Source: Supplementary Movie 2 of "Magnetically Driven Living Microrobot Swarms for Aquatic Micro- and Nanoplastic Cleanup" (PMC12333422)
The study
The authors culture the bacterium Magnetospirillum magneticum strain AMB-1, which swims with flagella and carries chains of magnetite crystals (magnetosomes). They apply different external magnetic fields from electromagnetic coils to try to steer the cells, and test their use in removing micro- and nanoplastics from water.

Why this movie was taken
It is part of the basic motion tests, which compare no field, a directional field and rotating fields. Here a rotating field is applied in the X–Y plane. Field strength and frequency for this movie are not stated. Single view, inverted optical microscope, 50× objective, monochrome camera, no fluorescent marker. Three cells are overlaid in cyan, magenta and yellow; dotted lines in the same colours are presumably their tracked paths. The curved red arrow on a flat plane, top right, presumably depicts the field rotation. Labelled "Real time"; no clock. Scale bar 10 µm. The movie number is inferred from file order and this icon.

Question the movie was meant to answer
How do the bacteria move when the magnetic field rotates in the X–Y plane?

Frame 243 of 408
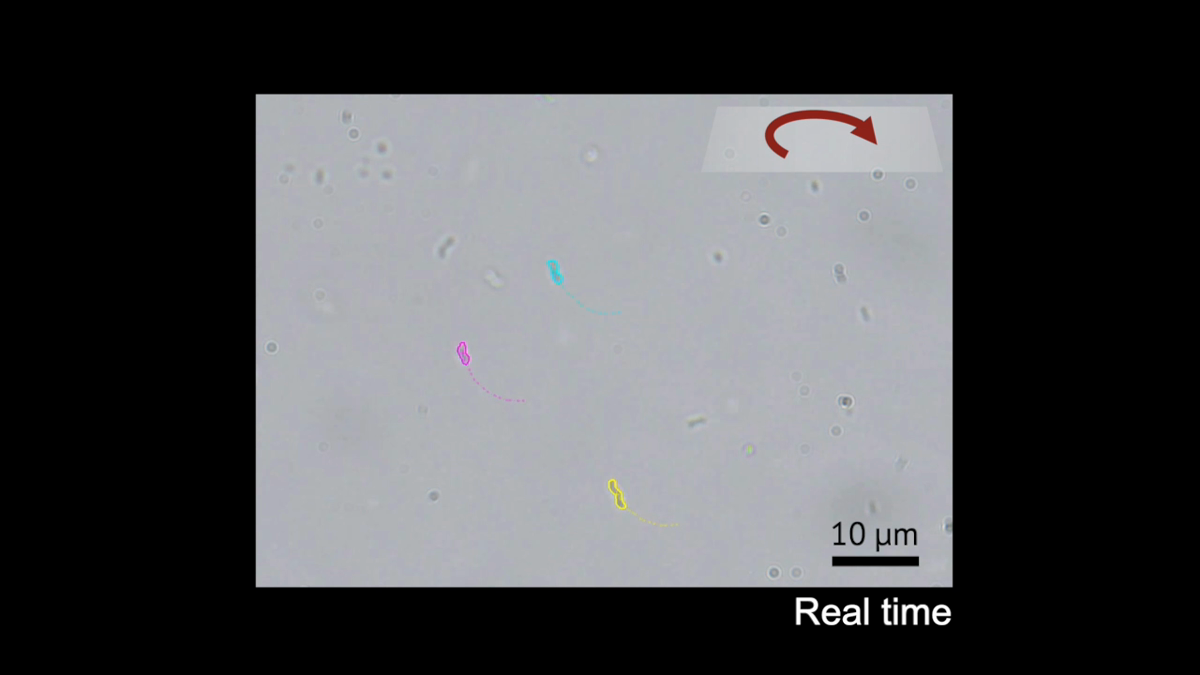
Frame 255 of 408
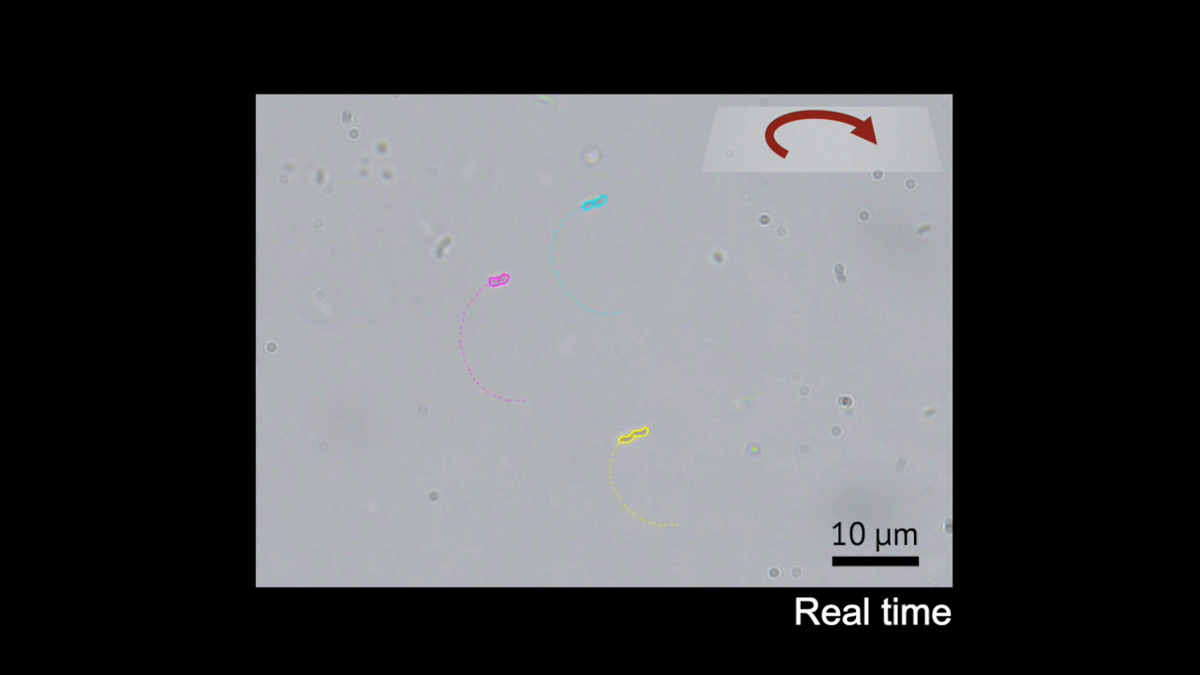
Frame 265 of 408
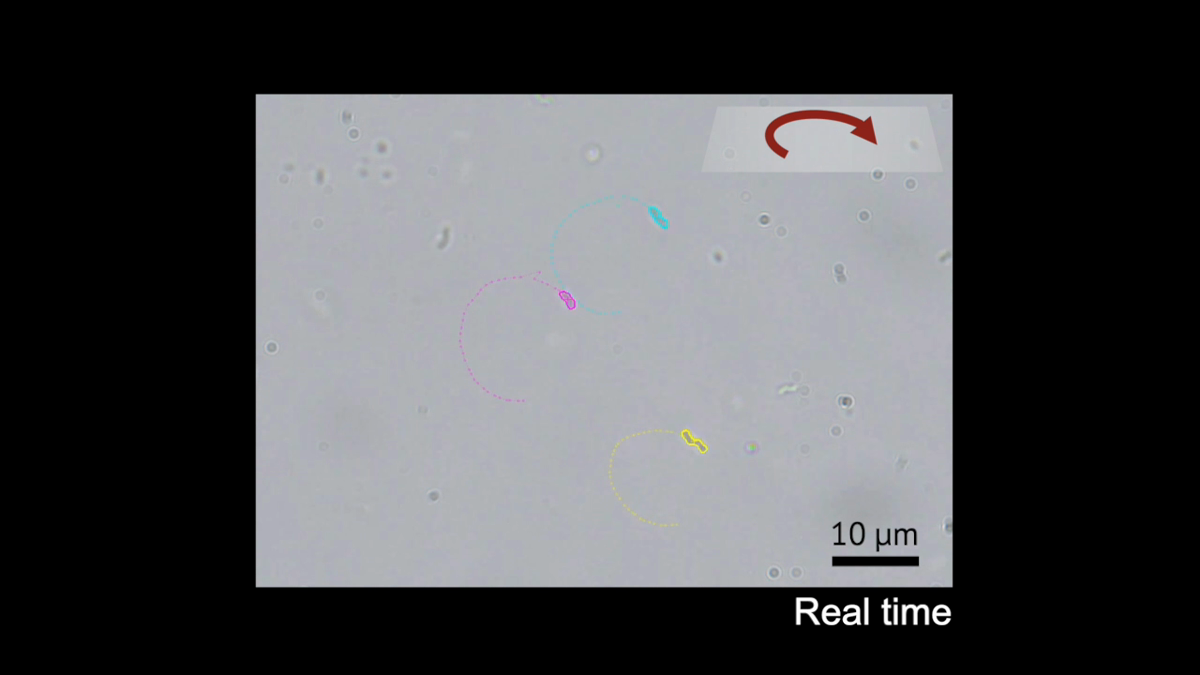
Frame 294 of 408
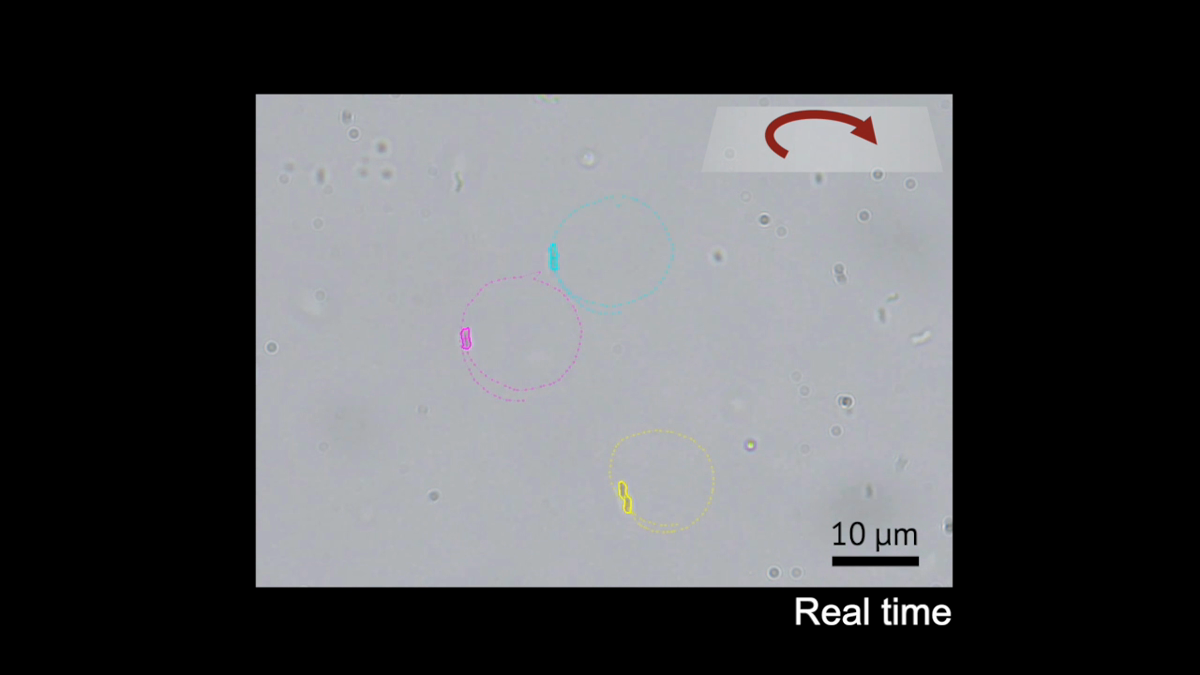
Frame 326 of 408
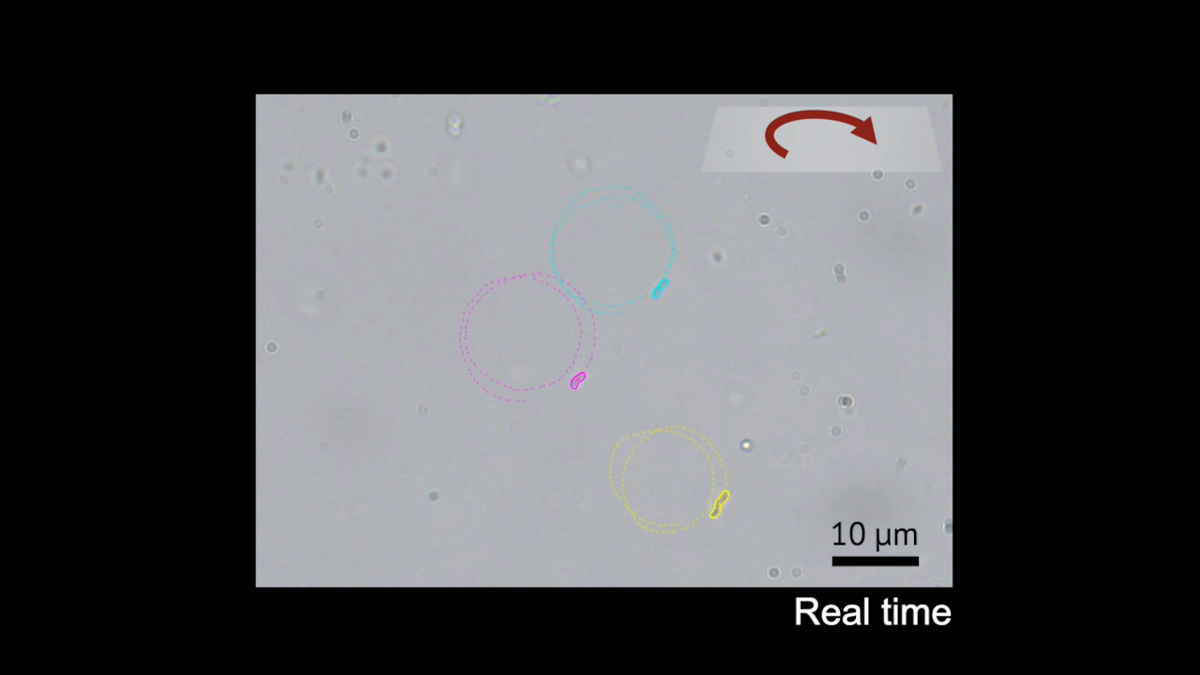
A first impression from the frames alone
All followed loopers share one phase, suggesting one swimming polarity. Seen: six or so loopers head within about 15 degrees of each other and none was found half a turn out of phase. Established: torque aligns the moment with the field whichever pole leads, so cells swimming with the opposite pole forward should loop in antiphase. Inference: these cells share a polarity, through oxygen sensing, culture or loading history, or selection of cells near one surface. The notes cite work describing cultured Magnetospirillum as without preferred polarity, so this deserves a count.

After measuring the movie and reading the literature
Steered bacteria mostly swim one way along field
All 6 circling cells in one movie and all of about 24 looping cells in another kept the same timing with the turning field, so in these views the steered cells swim the same way along it, although the strain is often described as having no preferred direction.

What cannot be settled comes first. These movies are cropped views, perhaps of one culture. They do not show the whole chamber, the oxygen, the growth history or the field independently of the drawn arrow. The cause of a shared direction, and whether it holds for the whole culture, are therefore untested.

What is seen is clear. A magnetic bacterium is turned by the field whichever end leads, so cells swimming opposite ways along the field would circle half a turn apart. In Movie 2, 6 of 6 loop sites share a phase to within 15 degrees, three of them without the authors' overlay. The best tracked cell made 3.4 turns without reversing. Other cells go straight through at similar speeds and ignore the field, so no flow is carrying cells round; lacking magnetosomes is a likely reason but untested.

Movie 3 gives a larger count. An automated search allowing every phase found 42 oscillation detections, about 24 distinct after merging neighbours, and none near antiphase. The same search found injected opposite oscillators, and kymographs agree.

Movie 1 is mixed in one place. In the right clip 12 tracks go with the arrow and none against. In the left clip 5 go with it and 2 against, with two more leaning against. One of the four, short and faint, lies within about 6 degrees of antiparallel and may be a true opposite swimmer; the others are curved or off axis. In the zigzag clip 6 of 8 compared movers follow the reference and 2 do not. A small opposite minority is therefore not excluded.

One shared polarity among the counted cells in the rotating-field views is well supported. A common oxygen response, growth history, or prior sorting by the steering field could each produce it. North- or south-seeking cannot be named.

The source paper describes designated directions, clockwise circles and synchrony. Its text as read, Figure 2 and Figures S2 and S3 give no phase or polarity. The nearest paper opened already reports almost all AMB-1 synchronized in the same direction, while stating that cultured cells have no preferred polarity. Another found AMB-1 swimming both ways. In a related species, polarity is acquired in an oxygen gradient under a field. What is left as new is the per-cell phase count and its reading as polarity: a new case of a known kind. Whole-chamber counts in replicate cultures, with oxygen and growth field controlled, would decide whether the culture or only the view was polarised.

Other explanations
1) Spatial sorting or clip choice: opposite swimmers may have been driven elsewhere by earlier directional fields, or obedient fields of view chosen. For: few cropped clips, sampling not described. Against: no evidence either way within the movies; untracked cells agree with tracked ones. About 0.4; it keeps one polarity in view but not in the culture. 2) Chance draw from a 50:50 mix: p 0.03 in Movie 2, negligible with about 24 of 24 in Movie 3 if cells are independent. Under 0.01. 3) Flow, stage motion or coil gradient: debris is still and straight swimmers cross without circling. Under 0.01. 4) Overlay artefact: three of six sites in Movie 2 and the Movie 3 cells carry no overlay. Under 0.01. 5) Small opposite minority missed or present: track 37 in the left clip is a candidate; cells that stay in view only briefly or have small amplitude were below the Movie 3 search (amplitude 28 px or more). About 0.4 for a minority of some percent. 6) Axial cells that happened not to reverse: would still give two phases, so it does not explain unanimity.

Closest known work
Nearest: PMC10016748 (opened), same strain with rotating and joystick fields, apparently the same group: almost all AMB-1 synchronized and moving in the same direction, cells without magnetosomes not following. It also says cultivated cells display no preferred seeking polarity, without reconciling the two. Left as new: an explicit per-cell phase count and its reading as polarity. PMC3861366 (passages): AMB-1 travelling both parallel and antiparallel with reversals, the opposite result on this strain. PMC13154873 (passages): M. gryphiswaldense gains a biased polarity in an oxygen gradient under a field, subtle in Earth's field, none in zero field, never exclusively one type; suggests lack of polarity may be a cultivation artefact, citing earlier work (its ref 7, not opened) that polarity inverts under anaerobic assay and is lost with agitation. PMC6056624 (passages): AMB-1 U-turns, no polarity count seen. PMC4077765 (passages): M. gryphiswaldense magneto-aerotaxis.

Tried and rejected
Against or unhelpful: left clip 5 with, 2 against, 2 leaning against; zigzag 2 of 8 off the common heading; Movie 3 track fits gave negative amplitudes for six tracks, mostly with positive or weak correlation (track 99, r -0.57, 85 and 77 also negative), none a clean antiphase oscillator, and a pooled sinusoid explained 54%, so I replaced it by the phase search with injected control. That search splits cells, hence the merged count of about 24; one of these at x 669-680 may be a ghost between neighbours. Drift, flow and overlay rejected. Straight swimmers' wobble at field period 0.2-5 px was comparable with the residual, so uninformative. Scale-bar measurement failed. No paper found counting polarity by phase in a rotating field.

